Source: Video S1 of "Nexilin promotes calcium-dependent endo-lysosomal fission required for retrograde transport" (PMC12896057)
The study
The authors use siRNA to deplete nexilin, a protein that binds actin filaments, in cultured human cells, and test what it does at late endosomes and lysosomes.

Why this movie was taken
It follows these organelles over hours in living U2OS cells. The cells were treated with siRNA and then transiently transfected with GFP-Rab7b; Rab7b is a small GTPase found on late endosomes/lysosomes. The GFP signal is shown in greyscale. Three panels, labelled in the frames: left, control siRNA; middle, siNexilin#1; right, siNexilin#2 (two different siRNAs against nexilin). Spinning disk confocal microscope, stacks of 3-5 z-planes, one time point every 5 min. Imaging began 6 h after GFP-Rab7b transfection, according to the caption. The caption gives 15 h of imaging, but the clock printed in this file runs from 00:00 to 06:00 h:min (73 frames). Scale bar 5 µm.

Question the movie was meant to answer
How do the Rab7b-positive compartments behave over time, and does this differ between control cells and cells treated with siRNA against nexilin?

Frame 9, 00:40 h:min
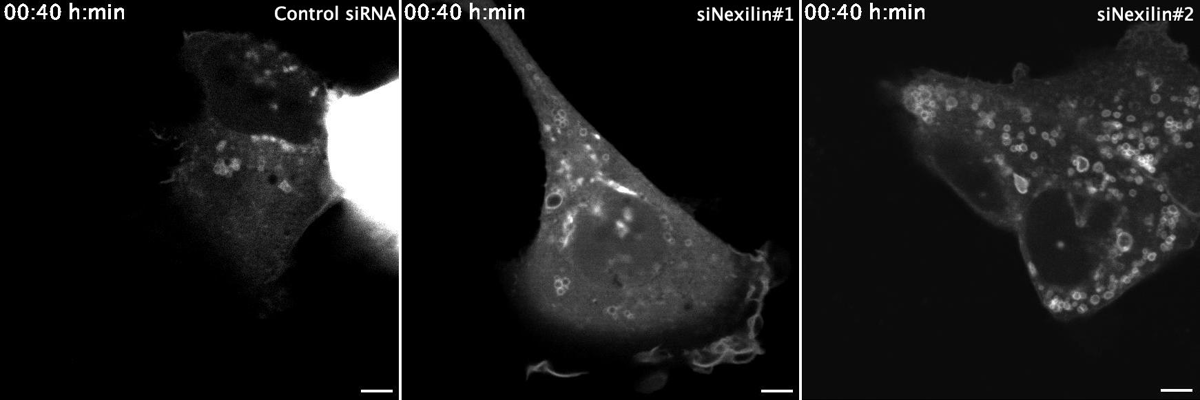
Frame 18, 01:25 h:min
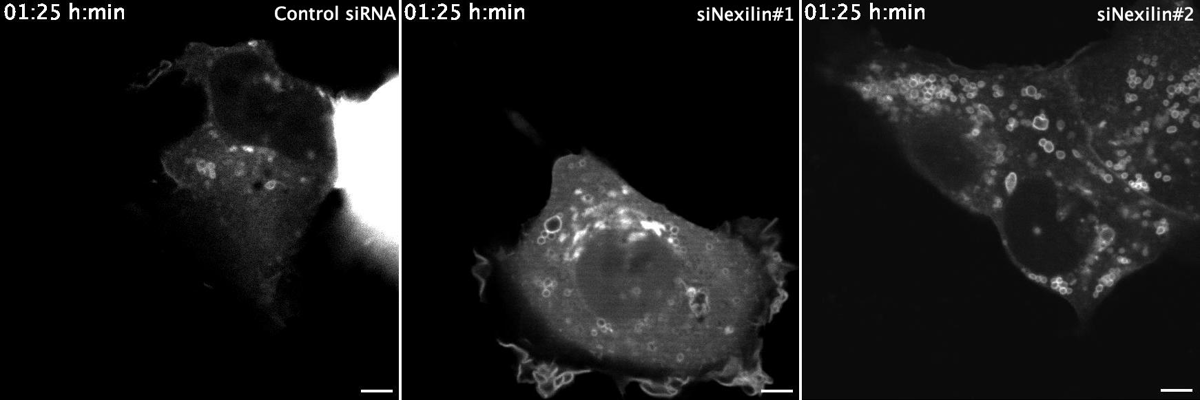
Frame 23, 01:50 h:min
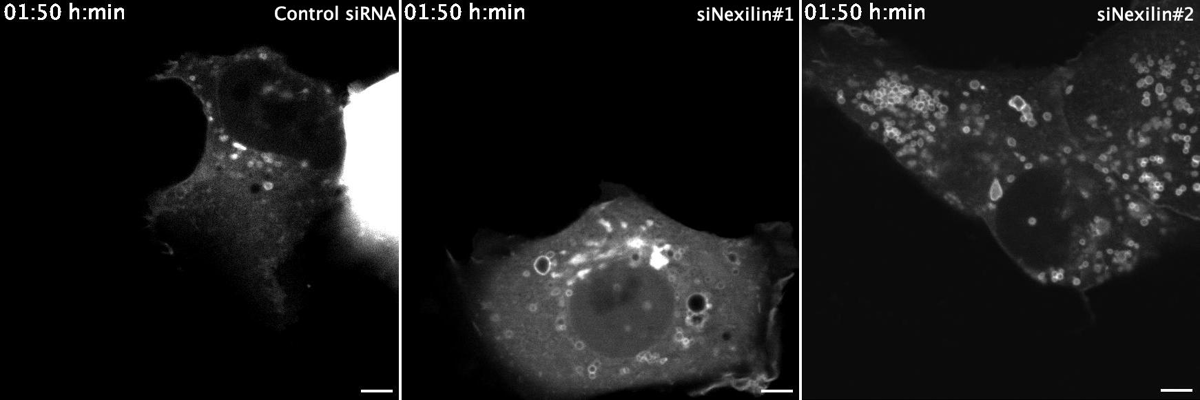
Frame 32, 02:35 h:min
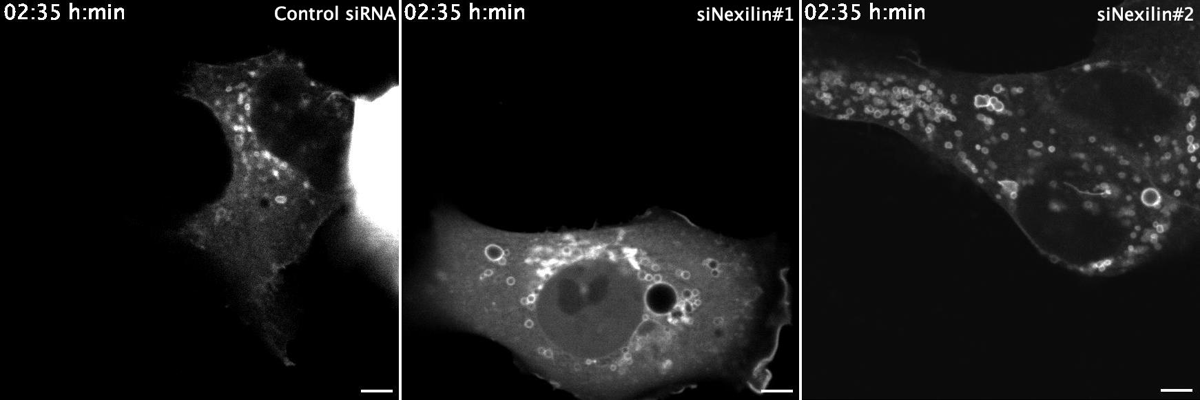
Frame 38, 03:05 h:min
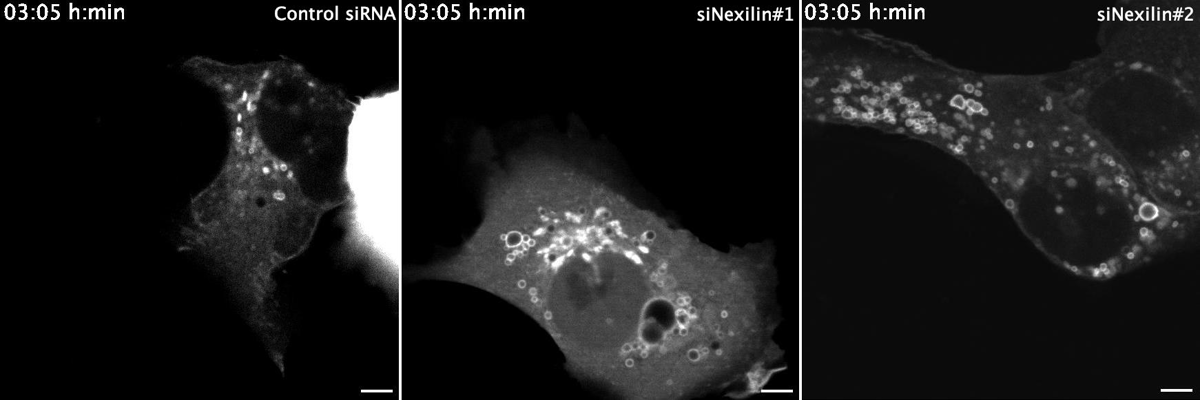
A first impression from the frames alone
A macropinosome-like vacuole may sort itself into a collapsed Rab7b-rich membrane domain and a smooth, re-inflating fluid compartment. Seen: a smooth vacuole about 5 µm wide appears at 01:00, becomes patchy and collapsed by 01:20-01:30, and from 01:40 a smooth dark vacuole swells directly against the patchy remnant. The two stay attached while the lumen of the smooth one reaches about 4.7 µm by 02:35, close to the size of the original vacuole. Known: macropinosomes usually shrink as they lose fluid and membrane. Inference: shrinkage may have been followed by separation of membrane from fluid, with the smooth compartment refilling because fluid or ion export fails. The notes treat these as two vacuoles with opposite fates; one organelle dividing into two domains is an alternative. Caveat: 5 min intervals and few z-planes do not show where the second vacuole came from.

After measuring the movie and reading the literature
One vacuole collapses; another swells beside it
In one nexilin-siRNA cell, seen once, a big fluid-filled vacuole shrivels to a patchy knot within 20 minutes and a smooth vacuole then swells against the knot to about the first one's size, but nothing shows that it came from the first, although the paper's hourly figure marks the two with the same arrow series.

Not tested first: there is no fluid tracer, no fast z-stack and no second event, so neither the origin of the second vacuole nor any effect of nexilin can be shown. This is one event in one cell.

A large smooth vacuole appears beside the ruffling edge of the siNexilin#1 cell at 01:00, having been absent five minutes earlier. Its lumen shrinks from about 4.2 to 1.4 µm in 20 minutes while its outline becomes angular, short tubules project and GFP-Rab7b condenses into bright patches. This is the shrinkage, crenation and tubulation described for macropinosomes. Macropinosome origin is inferred.

From 01:40 a smooth, round, dark vacuole grows against the remnant, from 1.6 to about 4.2 µm by 02:35. A separate 1.2 µm dark body keeps its size throughout, so the focal plane did not drift, and the vacuole's edge does not sharpen as it enlarges, as a sphere rising through the plane should. Against this, absolute edge widths overlap the simulation, the lumen is too pale in the first two frames, and the off-plane control vacuole read as blurred in only some frames. Real growth is therefore likely, not proven; the first ten minutes may include movement into the plane. The first reader's description stands.

The proposed meaning, one organelle sorting itself into membrane and fluid parts, does not gain support. At 01:25 the later site is bright, at 01:30 ordinary cytosol, and only at 01:35-01:40 does a dark lumen emerge. By then the remnant holds about 1 µm3 of visible lumen against roughly 40 µm3 that accumulates later, so the new compartment cannot be storing the old fluid unless that fluid sat off-plane. No neck is visible. The strongest contrary point is that the new vacuole arises where the remnant's bright, tubule-bearing cap had been. A second large vacuole follows its own course and apparently joins the swelling one at 03:00-03:10. I put two vacuoles at about 65%, re-swelling of a bud at 20% and an off-plane bulb at 13%.

The most useful result concerns the source paper. Supplementary Fig. 6 shows this cell hourly, with an arrow on the original vacuole at 01:00 and on the second vacuole from 02:00. The collapse lies in the omitted hour, so the series reads as one organelle that persists and enlarges; the movie does not establish that. The text says these compartments continued to fuse. The paper's population counts rest on other data and are not affected.

Shrinkage, swelling and fusion are each known; I found no report of this pairing in a limited search.

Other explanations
1. One organelle divides into a membrane-rich domain and a smooth domain that refills (about 20%). For: position at the remnant's bright cap, lasting contact, final size equal to the original. Against: a 15-20 min gap with no smooth compartment in plane, no neck, almost no fluid left in plane to inherit; the equal size is not an end point, since the vacuole later joins another and enlarges. It survives only as re-swelling of a bud.
2. Fluid bulb parked above or below the plane and rising into it (about 13%). For: explains equal volumes, the pale lumen at frames 21-22 and the lack of a visible source; absolute edge widths do not exclude it. Against: constant dark-body focus and an edge-width trend opposite to the prediction. It could explain the first appearance more easily than all the growth from 2.2 to 4.3 µm.
3. The pre-existing dark body is the precursor (about 1%). It touches the remnant at frame 18 but moves off and coexists with the new vacuole from frame 21.
4. Stage drift, splice or saturation (about 1%): no repeated frames, and under 0.6% saturated pixels.
How the second vacuole grows is untested. Small visible rings are about 1-2 µm3 at most, so tens of fusions would be needed, and rings accumulate around it in frames 31-36 rather than disappear (by eye). Osmotic entry is at least as plausible as fusion.

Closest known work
Nearest, PMC9203271 (opened): macropinosomes shrink by osmotic ion/water exit, which facilitates tubular budding; silencing TMEM206 slows shrinkage in HT-1080 cells. Same: shrinkage then tubules. Left as new: only the pairing of a shrunken Rab7b-rich remnant with a vacuole swelling in contact with it, once.
PMC9630563 (opened): review of shrinkage, crenation and tubulation; matches frames 13-18.
PMC8325962 (opened): JIP4/Phafin2 tubulating subdomains on macropinosomes; subdomains are known, not a collapsed domain paired with a swelling one.
PMC3118192 (opened): ruffle-derived macropinosomes fuse with each other into large Rab7/LAMP1-positive vacuoles under a drug. Same: growth and merging. Differs: no preceding collapse.
PMC10803372 (opened): PIKfyve/p38 inhibition gives osmotic swelling of Rab7-positive late endosomes and less fission; vacuoles collapse on washout. Same kind of swelling; different trigger.
PMC11498936 (opened): fast homotypic and slow heterotypic late-endosome fusion; relevant to the merger in frames 37-39.
PMC7365084 (Freeman 2020) could not be opened, so this primary source is untested here.

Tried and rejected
A first local-minimum search at frames 19-20 could not separate the nascent vacuole from cytosolic texture; a percentile test replaced it. A first edge-width fit with a free centre was unstable (frame 19 returned a nonsense 4.1 µm) and was replaced by centroid-based profiles. A check returned nothing and was rerun as checks. The automatic vacuole counter misses lumens containing internal bodies after frame 38, and its hits above 1.8 µm in panel 3 were not verified, so it is not used to compare conditions. The simulated blur is sharper than the real one, so only relative edge trends are used.

